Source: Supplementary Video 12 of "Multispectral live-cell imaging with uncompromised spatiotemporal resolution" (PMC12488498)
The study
The authors build an eight-camera module and an unmixing algorithm for imaging many fluorophores at once in live cells. They also make minibinders, small computationally designed proteins that bind the extracellular part of cell-surface receptors, and label them with dyes to follow receptors at endogenous levels.

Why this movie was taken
It is a control for one minibinder, filmed by ordinary two-colour spinning-disk confocal microscopy (channels taken sequentially, 60x objective, 37 °C), not with the multispectral module. The live cells are, according to the methods, mouse 3T3 cells stably expressing EGFP-WASH, incubated with the binder. Left, magenta: transferrin receptor minibinder labelled with Alexa Fluor 647. Middle, green: EGFP-WASH, a marker of early/sorting endosomes. Right: merge. The inset at lower left of each panel enlarges the white boxed region. The printed clock runs from 0 to 120 s over 121 frames, about 1 s apart. Scale bars are drawn, but their lengths are not given in the available text.

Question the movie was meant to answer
Where is the labelled minibinder in the cells relative to EGFP-WASH, and how do the two signals behave over time?

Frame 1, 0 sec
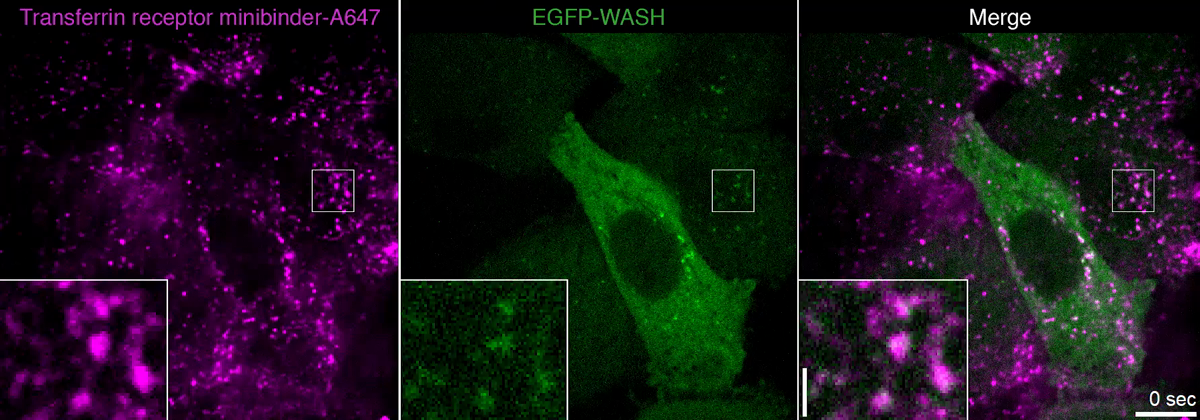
The transferrin receptor carries iron-loaded transferrin into cells: clathrin-coated pits internalise it constitutively, early endosomes release the iron, and the receptor returns to the surface within minutes. WASH acts on the cytosolic face of those endosomes, where it activates Arp2/3 to build small branched-actin patches that help sort receptors into recycling carriers. The minibinder grips the receptor's extracellular part, so after uptake it should lie in the endosome lumen, across the membrane from WASH. The experiment asks whether the binder follows this route.

At time zero the cells have probably already internalised much of the binder, which sits in many discrete puncta across their cytoplasm, although some spots could be receptor clusters at the surface. The central cell expresses much more EGFP-WASH than its neighbours; most is a diffuse cytoplasmic pool excluded from the nucleus, with bright endosomal puncta beside the nucleus, several overlapping binder. In the enlarged region of a dimly expressing neighbour, faint WASH patches lie on or against some of the brightest binder spots, while other binder spots have little detectable WASH. That fits receptor spread over several compartments, only some of them WASH-positive, but weak EGFP could also hide WASH. Shared movement will be the stronger test.

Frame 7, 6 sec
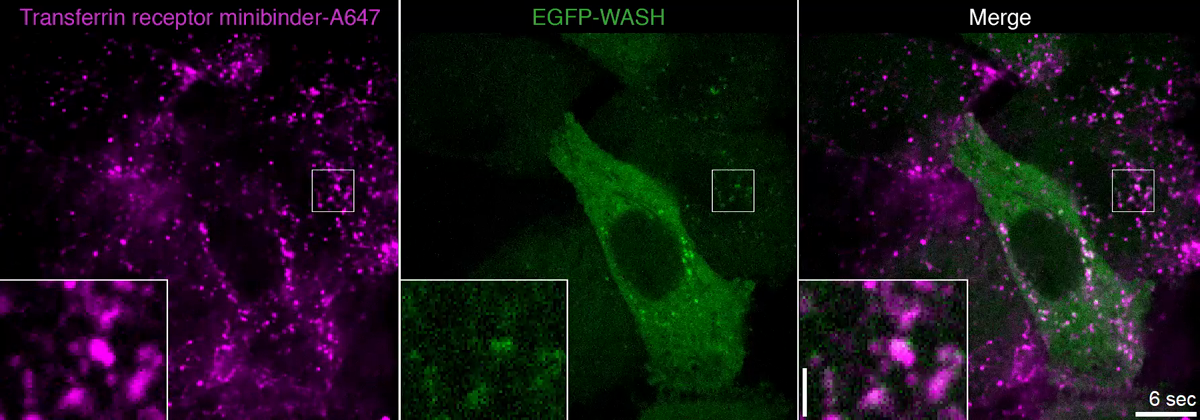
Over six seconds the larger endosomes mostly stay in place but keep changing shape, while their WASH association appears to last. In the enlarged region, the central binder-filled compartment moves little, yet it goes from nearly round to elongated and tilted. Its neighbour near the region's edge becomes broader and more compact within about two seconds, then stretches along a different axis, and the cluster above keeps rearranging. Motor pulling, membrane tubules starting to form, or separate vesicles sliding past one another could each explain this; the images cannot resolve which.

A faint WASH patch recurs on the central compartment and is still on it at 6 s. The brighter WASH puncta beside the nucleus of the central cell also persist with binder. This modestly strengthens the case that the binder occupies WASH-bearing endosomes, although these barely travel, so shared movement is still largely untested. The weaker WASH patches flicker near the noise level, so their disappearance cannot be read as WASH detaching.

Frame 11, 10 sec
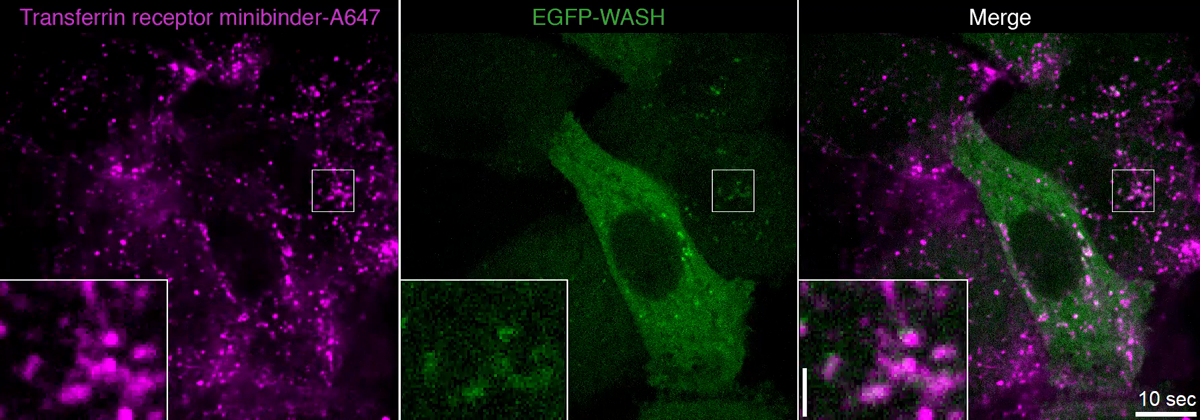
The endosomes in the enlarged region are contacting and separating, probably exchanging or dividing receptor-rich membrane. At 6 s the central binder-filled compartment has a smaller one just above it. By 7 s they form one continuous column, at 8 s a constriction divides it, and by 9 s two distinct bodies remain. By 10 s the upper body is compact, while the lower has spread and dimmed. The hooked compartment beside them also resolves into a spot and a lower portion. Fission of a transient tubule fits, as does brief contact or vesicles overlapping below the resolution limit; dimming could also reflect a shift in focus.

WASH is strongest on the central compartment at 7 s, but from 8 s each body has a patch of its own, with more WASH near the junction between them, and both still carry WASH at 9–10 s. WASH-driven actin helps endosomes divide in other cells, so this placement is suggestive. The signal separates as the binder bodies do, the first hint of the two moving together, though the distance is small and EGFP is noisy.

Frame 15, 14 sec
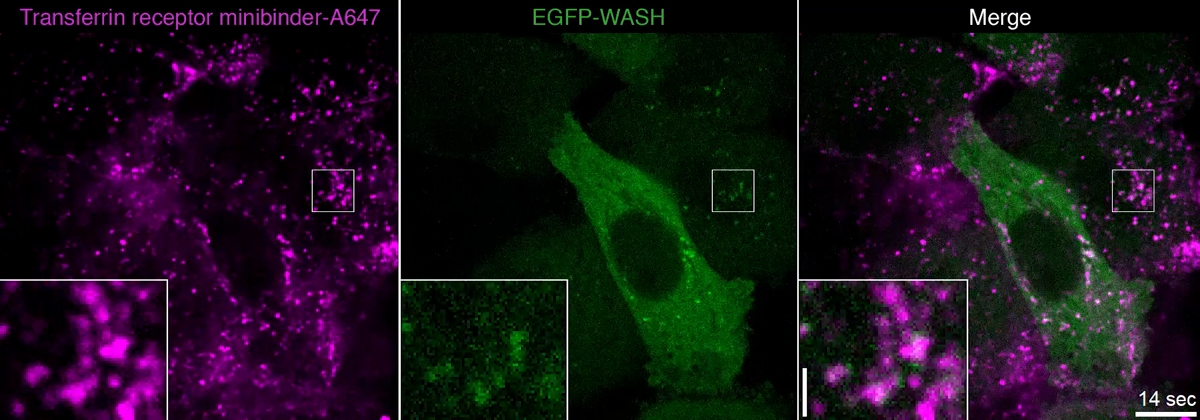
The two central endosomes in the enlarged region come back together, so their separation at 9–10 s was not a completed departure. They are still distinct at 11 s, touch by 12 s, are joined by a bridge at 13 s and form one broad, tilted body at 14 s. The earlier reading of probable division now looks too strong: repeated contact between tethered early endosomes, or one compartment that was pinched but never cut, fits better. True fusion cannot be told from close apposition at this resolution.

The WASH patch stays with the upper body as it approaches its partner, then lengthens at 13–14 s across the joined compartment and slightly beyond it. Holding together through this rearrangement strengthens the case that binder and WASH mark the same endosome, though displacement is still small. The longer patch could be a WASH domain spreading along the membrane, or a second faint patch beside it. The perinuclear WASH puncta of the central cell still carry binder.

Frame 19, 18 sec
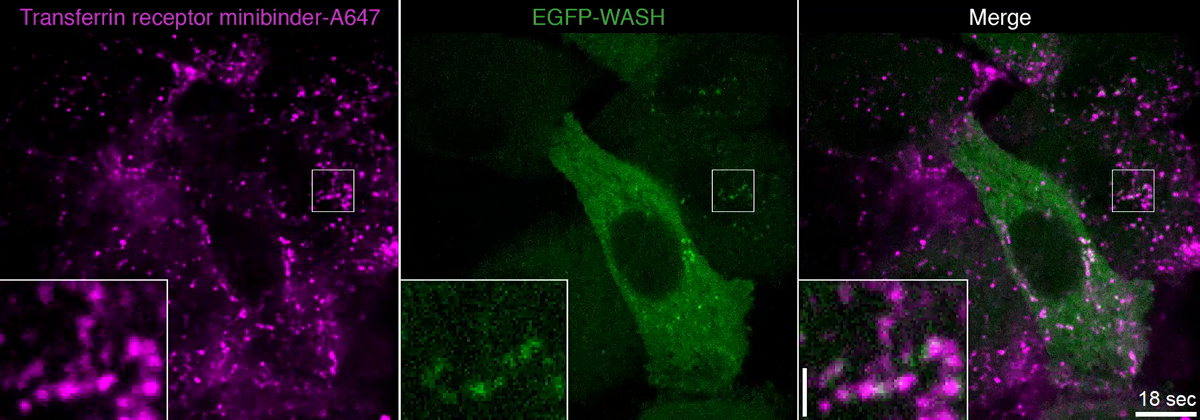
The two central endosomes of the enlarged region separate again, this time more widely, and the detectable WASH goes with the upper one. The body joined at 14 s shows two lobes by 15 s. They remain distinct at 16 s and are nearly bridged at 17 s. Within the next second the upper one shifts outward against a neighbouring compartment, while the lower appears to join a row of binder-filled endosomes. This fast final step after seconds of hovering is what release of a tether or a motor-driven pull would produce. Membrane scission is also possible, but at one frame per second identities through the last step are uncertain.

WASH stays on the upper body through 17 s, then stretches obliquely along its displaced position at 18 s, while the lower lobe is as bright with binder but has almost no detectable WASH at 15–16 s. The WASH patches in the lower row were already there at 14–15 s, so they mark other endosomes. This is the best evidence so far that binder and WASH move together, though over a short distance, and the first clear case of one receptor-rich body parting from another with little WASH. A retained WASH domain or two unlike neighbouring endosomes would look the same. The central cell's perinuclear puncta still carry both signals.

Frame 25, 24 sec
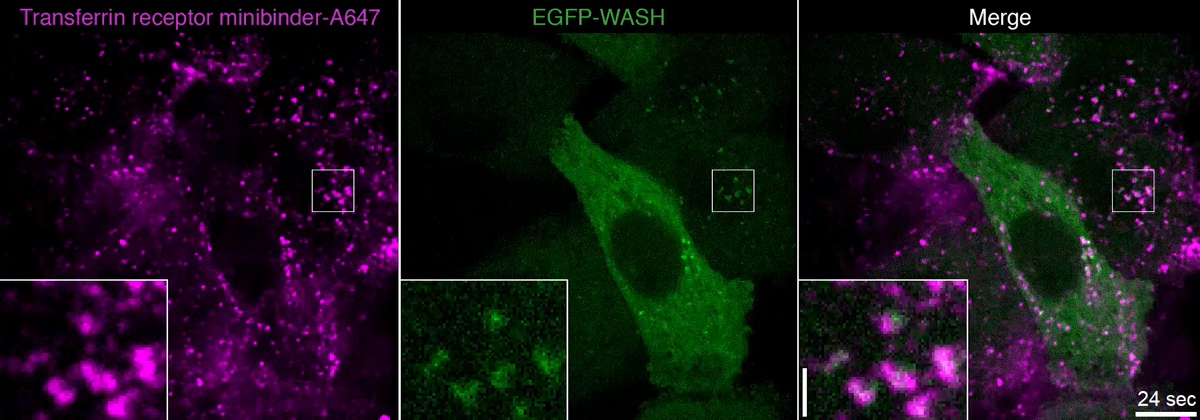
The endosomes in the enlarged region sort themselves out of a joined network into separate bodies, most of them carrying both binder and WASH. From 18 to 20 s, a thin, beaded strand of binder reaches away from the lower cluster. By 21 s it has broken, leaving a short, tilted rod that becomes a compact spot by 22 s and then hardly moves. A receptor-rich tubule that is cut, its fragment recoiling into a rounder carrier, would behave this way. A chain of small vesicles dispersing, or part of the strand leaving focus, would look similar.

WASH becomes detectable on the strand around 20 s, stays with the rod at 21 s, and sits on the compact spot through 24 s. In other cells WASH-driven actin promotes tubule scission, but actin is unseen here, so that role is a guess. By 24 s separate WASH patches match individual binder bodies in the lower cluster too, making chance overlap in a crowded region less likely.

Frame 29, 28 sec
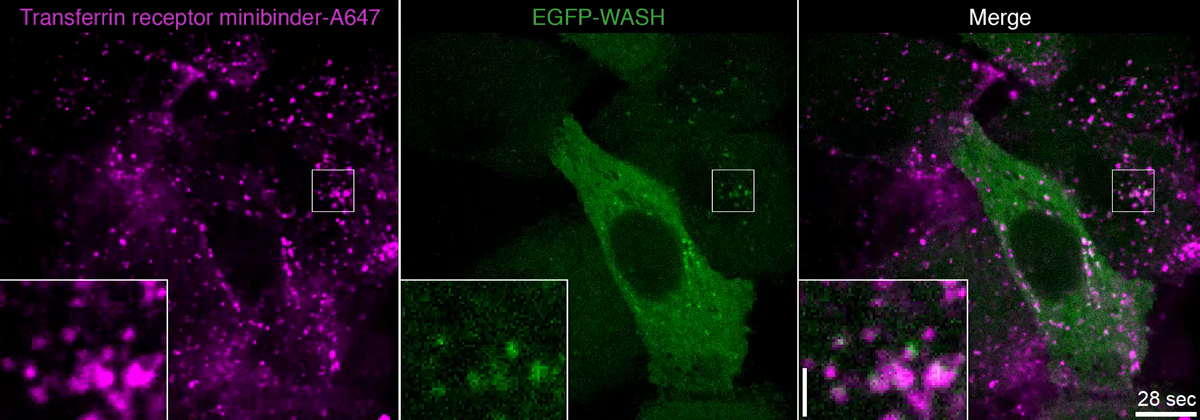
The compact endosome above the lower cluster appears to divide unequally, with most of its detectable WASH leaving with one part. By 25 s it has stretched toward the cluster, WASH lying on the stretched side. At 26 s two binder bodies are separate. One stays almost in place, with little detectable WASH, while the other carries the WASH patch toward the cluster, reaching its edge by 28 s with weaker binder. This is the clearest shared movement so far, and it supports binder and WASH being on the same endosome.

Polarised WASH would fit a membrane domain held together during tubule scission, but two vesicles previously stacked within the resolution limit would separate the same way. The continuing division weakens the earlier idea that this spot was a finished carrier. The faint elongated compartment to its left also resolves into two bodies, but here WASH is shared about equally between them, so parting endosomes do not always differ in WASH. The lower cluster crowds together again, keeping both signals.

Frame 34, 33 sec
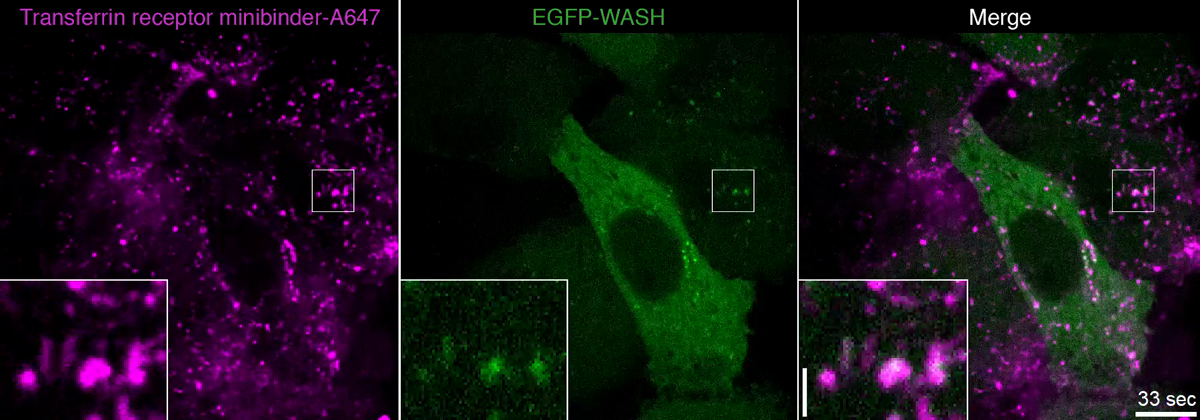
The lower cluster in the enlarged region condenses into two main endosomes, each with its own WASH patch, probably by merging or close packing of neighbours. The WASH-bearing body that reached the cluster at 28 s is no longer separate: at 30 s WASH forms one oblique patch across the central mass, then tightens with the binder into a compact spot by 32–33 s. Its companion elongates from 30 s, is thinnest at 32 s and becomes irregular again at 33 s, keeping WASH without any clear cut. Pulling or tubulation could do this, as could vesicles aligning.

The WASH-poor part left behind at 28 s does not travel far. It slips down beside the cluster by 30–31 s, dims, and probably becomes one of two faint rods seen there at 33 s, still with little detectable WASH. The other rod lies where the upper body of the left-hand pair was and carries that body's WASH, so neighbouring endosomes keep their difference in WASH as they change shape. Fast movement during exposure could explain the rod shapes. Because binder and WASH reorganise in step, the case that they share endosomes grows stronger.

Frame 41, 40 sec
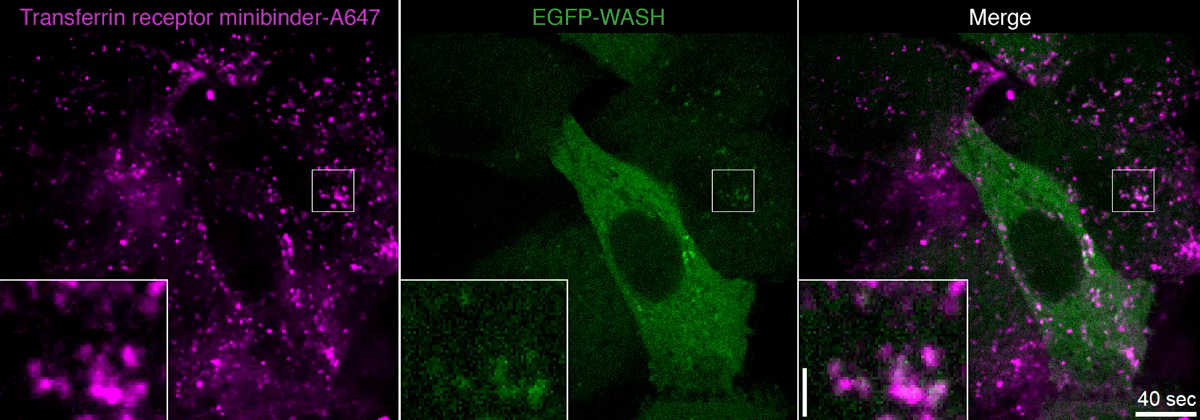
The two main endosomes of the enlarged region's lower cluster draw together, part and then break up into several smaller bodies, each change taking only a second or two. At 33 s a clear gap separates them; by 35 s binder bridges it, and at 36 s they look like one broad body. WASH nevertheless keeps two maxima there, so tight docking, or fusion with two WASH domains still apart, fits better than complete mixing. The gap reopens by 38 s, narrows again at 39 s, and by 40 s binder forms a looser group of lobes. WASH loosens with it, from two compact patches into a weaker, broader band along the lower cluster. Fragmentation by motor pulling could do this, as could stacked vesicles fanning out or a small focus shift.

The faint rods beside the cluster persist, tilt and shorten into spots by about 36 s, so my suggestion that fast movement during exposure made them rod-like now looks less likely than brief tubules or aligned vesicles. The parallel loosening of both signals again favours shared endosomes.

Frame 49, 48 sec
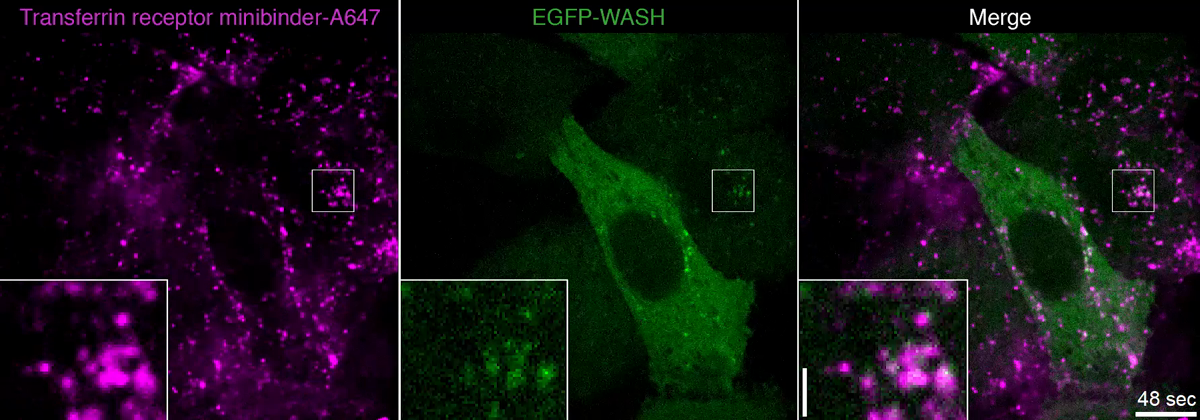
The endosomes of the enlarged region's cluster keep regrouping, and the loosening at 40 s proves reversible, so it was probably not lasting fragmentation. At 41 s the binder traces an arch rising from the lower mass, which opens into separate spots by 43 s. A looped receptor-rich tubule breaking up would look like this, as would a chain of vesicles losing contact. Small bodies are spread most clearly at 44–45 s, then crowd into a compact mass by 47–48 s, as endosomes held near one another by tethers or short cytoskeletal tracks might do.

WASH changes from a curved band along the lower bodies at 43–44 s into several discrete patches by 48 s, even as the binder bodies crowd together. This argues against complete mixing and favours close packing of endosomes or distinct WASH domains. A compact binder spot stands clear above the cluster at 47–48 s and carries a small WASH patch of its own. It may be a newly separated endosome or carrier, but its origin is uncertain.

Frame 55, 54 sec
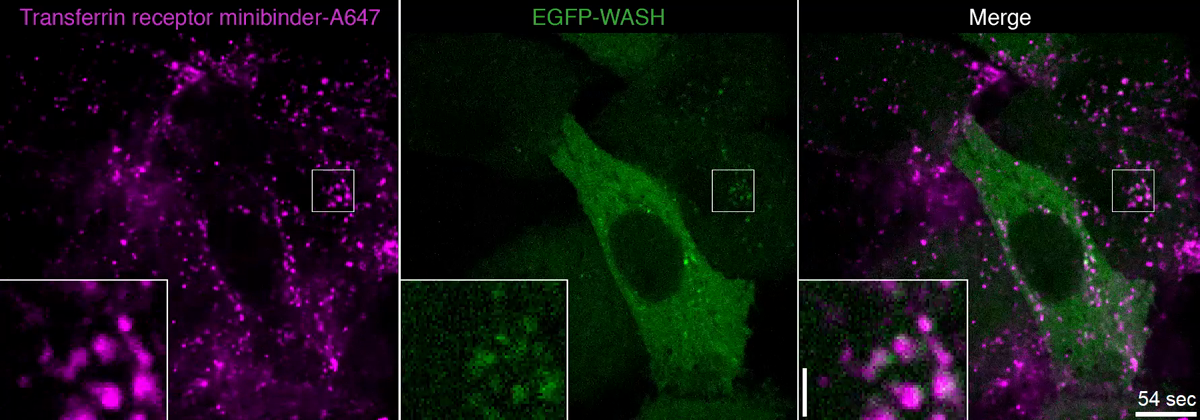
The endosome cluster in the enlarged region opens out again, and the compact binder spot that stood above it is drawn back into contact, so my suggestion of a newly separated carrier now looks less likely. The dense lower mass is still crowded at 49 s, shows separate upper lobes by 50–51 s, and by 54 s has spread into an arc of bodies around a binder-poor gap. The spot broadens at 50 s, stays apart through 52 s, gains a faint bridge to a body below at 53 s, and by 54 s is linked by a beaded strand to the lower mass. A receptor-rich tubule would look like this, as would vesicles lining up along a cytoskeletal track.

Beside the cluster, a faint curved binder strand at 51–52 s has given way to a spot by 53 s, perhaps a tubule retracting or breaking.

WASH spreads and weakens with the opening bodies, its patches still overlapping or flanking several of them. The upper spot keeps a WASH patch, dimmer than the cluster's, in every frame from 49 to 54 s, so it behaves as a small WASH-bearing endosome rather than a WASH-free carrier. The joint loosening again favours shared endosomes.

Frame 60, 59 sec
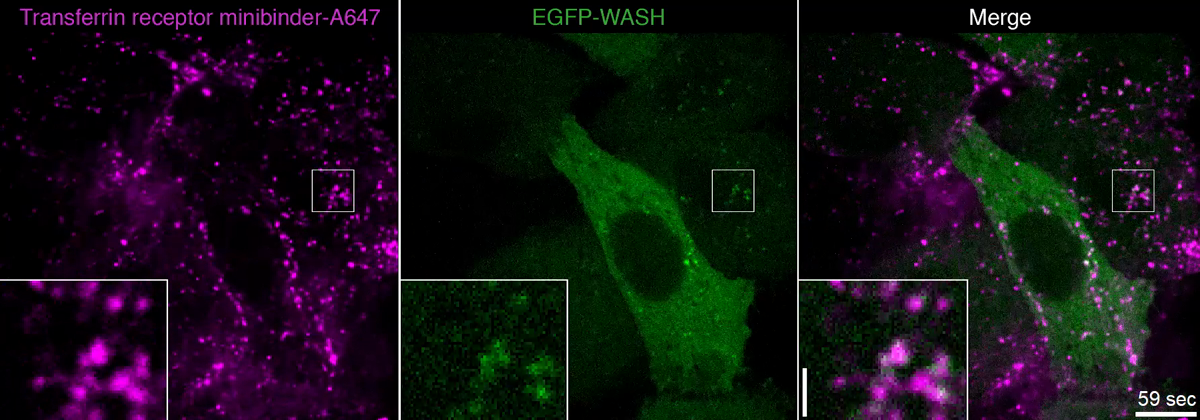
The compact endosome above the cluster now leaves, which revives the idea that it is a carrier; the contact at 53–54 s was temporary. Its beaded link gives way by 55 s, leaving a small body below it. The spot then moves steadily away until about 56–57 s and stops, while a second binder body enters from beyond the enlarged region and settles nearby. A brief motor-driven run after a tubule was cut or a tether released would fit, but membrane scission itself is not resolved. The WASH patch travels with the spot: it is plain at 55–56 s, weakest at 57–58 s and detectable again at 59 s. The dip is too brief and close to noise to show WASH leaving, so this looks like a WASH-bearing endosome on the move. The newcomer has much less WASH.

The remaining bodies gather from an open arc into two main groups by 57–59 s. WASH gathers with them, its loose patches becoming two stronger areas over the same groups, so binder and WASH travel together on both the departing body and the ones that stay.

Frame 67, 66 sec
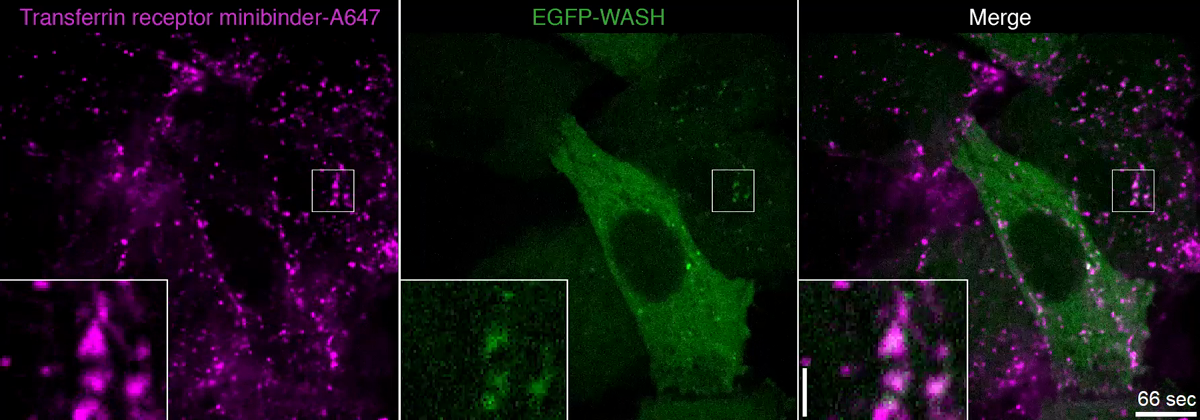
The endosomes of the enlarged region resolve into a column beside a second group, and a thin, receptor-rich tubule probably then spans the space above them. First, the second of the two bodies standing apart at 59 s, the one that had come in from outside, moves toward the cluster at 60 s and is no longer separate at 61 s, perhaps docking with the right-hand group. It has almost no detectable WASH, so it could be an incoming endocytic or recycling vesicle. The first body stays away, still with weak WASH.

By 64 s the central endosome tapers to a point and a tailed spot lies above it. At 65 s a faint curved strand runs from that spot toward the right-hand group; at 66 s the central endosome's tip meets the spot, while a side strand persists. A membrane tubule fits best, though a vesicle moving during exposure could also leave a streak.

WASH stays on the central, lower and right-hand endosomes, with little detectable on the strand. That fits WASH domains on endosome bodies with receptor extending into tubules, but the strand may be too thin for weak EGFP to show.

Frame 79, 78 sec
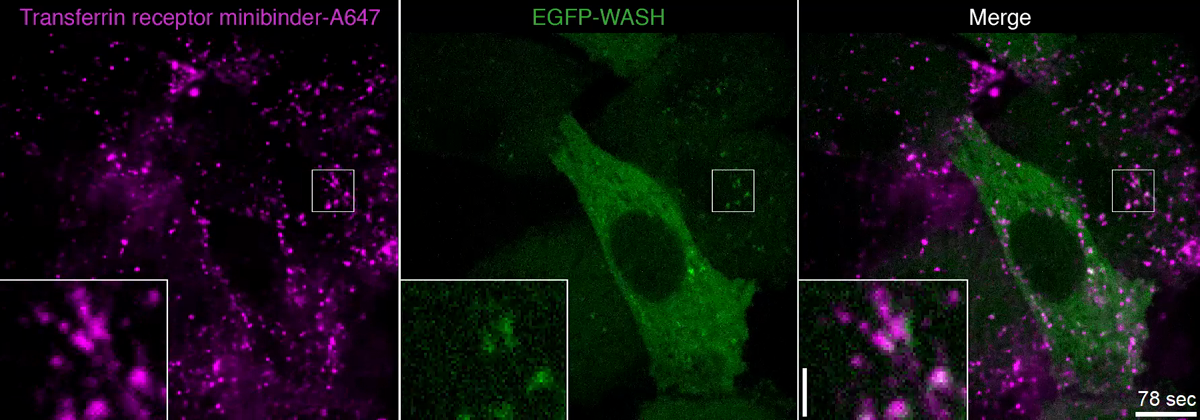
The central endosome of the enlarged region loses its tubule-like links and then parts, for a time, into two lobes that each keep some WASH. The strands seen at 66 s are hard to see at 68 s, when the upper spot stands apart, but a faint arc runs down from the central endosome's side toward the right-hand and lower bodies again at 69–71 s. Recurrence along nearly the same path favours a tubule, or a track used by tubules or vesicles, over a single moving vesicle's streak. The endosome now has two lobes, which stay joined through 72 s and show a clear gap at 74–76 s. By 78 s they touch again, with smaller bodies strung out above them. As before, transient separation of tethered endosomes fits better than completed fission.

WASH covers the two-lobed body at 68 s, divides with it into an upper, usually stronger patch and a lower one by 74 s, and is a looser patch around the touching pair by 78 s. Each lobe keeping WASH suits a divided domain, or two sorting endosomes side by side. The right-hand group keeps both signals. The lowest bodies slip to the lower edge of the boxed area and dim in WASH at 71–72 s, but both signals are there again by 73–74 s, so they move rather than disappear.

